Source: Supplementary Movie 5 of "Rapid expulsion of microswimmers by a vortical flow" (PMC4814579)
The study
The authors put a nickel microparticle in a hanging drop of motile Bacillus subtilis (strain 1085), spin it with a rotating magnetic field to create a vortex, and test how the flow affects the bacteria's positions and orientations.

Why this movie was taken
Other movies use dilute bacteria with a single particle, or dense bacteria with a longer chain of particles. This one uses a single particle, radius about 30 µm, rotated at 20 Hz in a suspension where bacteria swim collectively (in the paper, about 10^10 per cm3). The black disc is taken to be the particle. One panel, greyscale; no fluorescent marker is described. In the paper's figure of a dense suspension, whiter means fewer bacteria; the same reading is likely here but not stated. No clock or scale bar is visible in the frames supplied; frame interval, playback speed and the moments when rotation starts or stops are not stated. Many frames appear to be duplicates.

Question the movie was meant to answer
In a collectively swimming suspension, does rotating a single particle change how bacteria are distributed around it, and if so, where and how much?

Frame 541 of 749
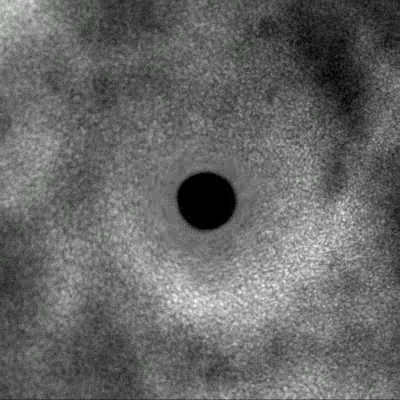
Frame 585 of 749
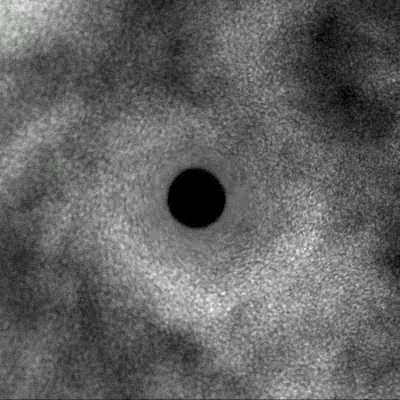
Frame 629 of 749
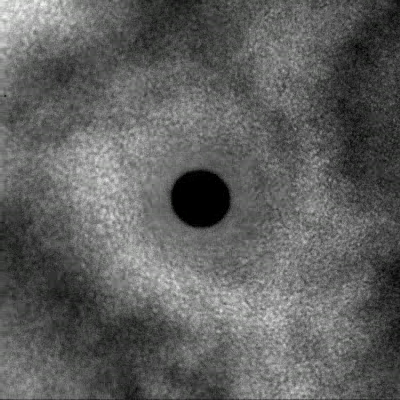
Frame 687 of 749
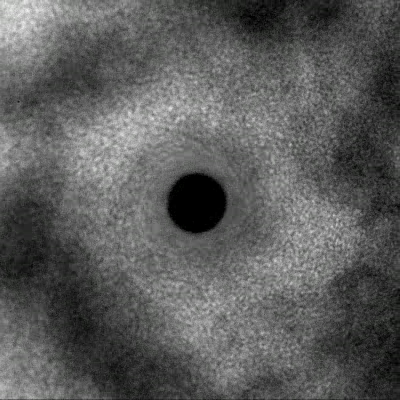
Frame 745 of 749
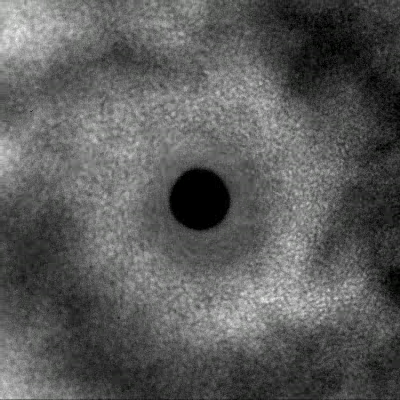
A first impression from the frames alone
A thin dense tongue spirals across the depleted ring just before the collar darkens on that side. Seen: at 599-629 a narrow dark streak leads from the outer crowd above the particle, curls clockwise through the weakest part of the ring and comes close to the collar. By 663 the collar is darkest on the flank toward which the streak led, and the streak then disappears from the ring. The collar darkens further by 745. Inference: the collar may be fed in discrete episodes, with collective jets injecting cells through gaps in the ring before fast inner flow wraps them round the particle. This would link two apparently separate features, outer depletion and inner retention. It is one event, so the order could be coincidence.

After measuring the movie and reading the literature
Dark streak wound through a cleared bacterial ring
In one event, a dark and probably crowded streak of swimming bacteria is carried round the vortex across a gap in the cleared ring while the zone beside the spinning particle darkens on the same side, but that zone was already darkening, and in the other three inward dark excursions it did not get darker afterwards.

Bacteria swimming across the vortex of a spinning particle are driven outward, leaving a bright, cell-poor ring. In this dense suspension the ring is uneven and a darker collar remains beside the particle. The first reader saw a dark streak cross the ring and asked whether it feeds the collar.

The decisive test, tagged cells followed inward, cannot be made here, and the best substitute mostly goes against feeding. Of four dark excursions toward the collar, only the one at frame 605 was followed by a darker collar sector; after the other three it brightened.

The streak itself is real, one event. Between frames 567 and 639 it is a dark filament above and to the right of the particle, up to 24 grey levels darker than its surroundings. It turns clockwise and leaves the ring by about 660, while the right side of the collar becomes darkest at about 640-660. The order of darkest moments runs inward: 593-595 beyond r 92, 607-611 at r 74-92, 655-659 at r 58-74 and 649 beside the particle.

However, the collar's right side had been darkening since about frame 481, from 119 to 97 grey levels by 601, and was half-dark at 591-595. The first reader listed this as a refutation. It is a partial one, since the fall steepens at 601-641.

The streak is best explained as an existing dark sector carried round by the vortex. That sector had been travelling round the ring since about frame 310. Fine texture turns roughly as r^-2.9, near the paper's flow law. A winding model with fitted rate beats a still pattern in 22 of 22 windows, but beats rigid rotation in only 8 of 22, or 5 of 6 late in the movie. Shear probably drew the sector into a spiral, but the margin is small. Radial direction is unresolved: the whole annulus favours inward motion in 6 of 6 late windows, the streak sector outward in 5 of 6.

The collar may be trapped cells. The source reports trapping in dilute suspension, and the group's later paper, the nearest known, images a dark disk under a much faster particle within a bright halo. What the collar is here is untested. Its dark side stays at roughly 0-90° for hundreds of frames while nearby texture appears to circulate, so depth, tilt or focus may contribute, and the whole image darkens.

No other movie matches these conditions, and the source does not describe the streak. I conclude: streak confirmed once; transport round the vortex supported; feeding undecided and unlikely. Repeats with tagged cells or depth imaging would decide it.

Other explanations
1. Episodic feeding of the collar by the streak (first reader), about 15%.
FOR: ring-then-collar order of minima in this event; dark contour creeping in to r 47; lasting right-side darkness with later lower and left darkening; inward-motion preference in 6 of 6 whole-annulus windows from 541; deeper excursions go with more collar darkening over the next 40 frames (correlation 0.37, from a slowly varying series, so not significant by itself).
AGAINST: collar already half-dark at 591-595; the darkest collar sector got darker after only 1 of 4 excursions; the streak-sector fit prefers outward motion in 5 of 6 windows. At 409 an equally dark ring sector was followed by a brighter collar (92 to 107), although that sector stayed beyond r about 76.

2. Collar darkness is a view of cells trapped under the particle, plus tilt, focus or depth effects, independent of the streak, about 25%. It is compatible with winding of the streak and concerns the collar.
FOR: the collar's dark lobe stays at roughly 0-90° for frames 100-430 while texture at r 46-76 turns at 2.25° per frame or more, so cells riding that flow should be smeared. Particle apparent radius and global brightness change.
AGAINST: texture correlation there is weak (0.09-0.18), so the speed is uncertain, and the late lobe lines up with the ring sector.

3. Noise or compression, below 3%: the streak lasts about 60 frames at 10-24 grey levels.

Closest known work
PMC5883006 (Instability of expanding bacterial droplets, 2018; passages read): nearest. At 400 Hz cells are expelled into a bright halo while a dark accretion disk forms beneath the particle; tomography places it in a thin layer, and the authors attribute it to motility across curved streamlines into a stagnation zone. Same: bright ring plus dark inner zone. Differs: 20 times faster rotation; the passages read do not describe streaks entering through the halo. Left as new: only the streak itself, one event, in a movie the source does not analyse for it.

PMC4814579 (source; opened): same expulsion and trapping; no streaks, no route by which trapped cells arrive.

PMC9728977 (swimmers in time-periodic flows, 2022; passages read): trapping in vortex cores and gathering along flow manifolds. Differs: vortex array, no spinning particle.

Winding of patches by differential rotation is general knowledge; I opened no paper on it.

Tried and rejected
- Late collar brightness from the first centre-finder: rejected, it jumped to a dark corner in some frames (corrected). A check main-movie profiles from frame 501 have the same fault.
- Reading inward flow from the whole-annulus fit: rejected as evidence, because the streak-sector fit gives the opposite sign and turning and radial motion trade off in a spiral.
- Winding as a proven cause of the spiral: narrowed, since rigid rotation does as well or better in 14 of 22 windows. With texture-fitted rates the model also lost to a static pattern at r 76-140 in 4 of 11 selected intervals (551-591, 401-441, 441-481, 681-721).
- Carrying the outer law into the collar: it fails there (correlation -0.44 to 0.02 versus 0.14-0.89 for a static pattern).
- Corner texture shifts as pure rotation: mostly whole-frame jitter, subtracted first.
- Ring-to-collar cross-correlation: 0.29 at zero lag, higher only at long lags with large angle shifts; no clear delay.
- Conversion to seconds: no clock, so no speeds in µm/s are claimed.

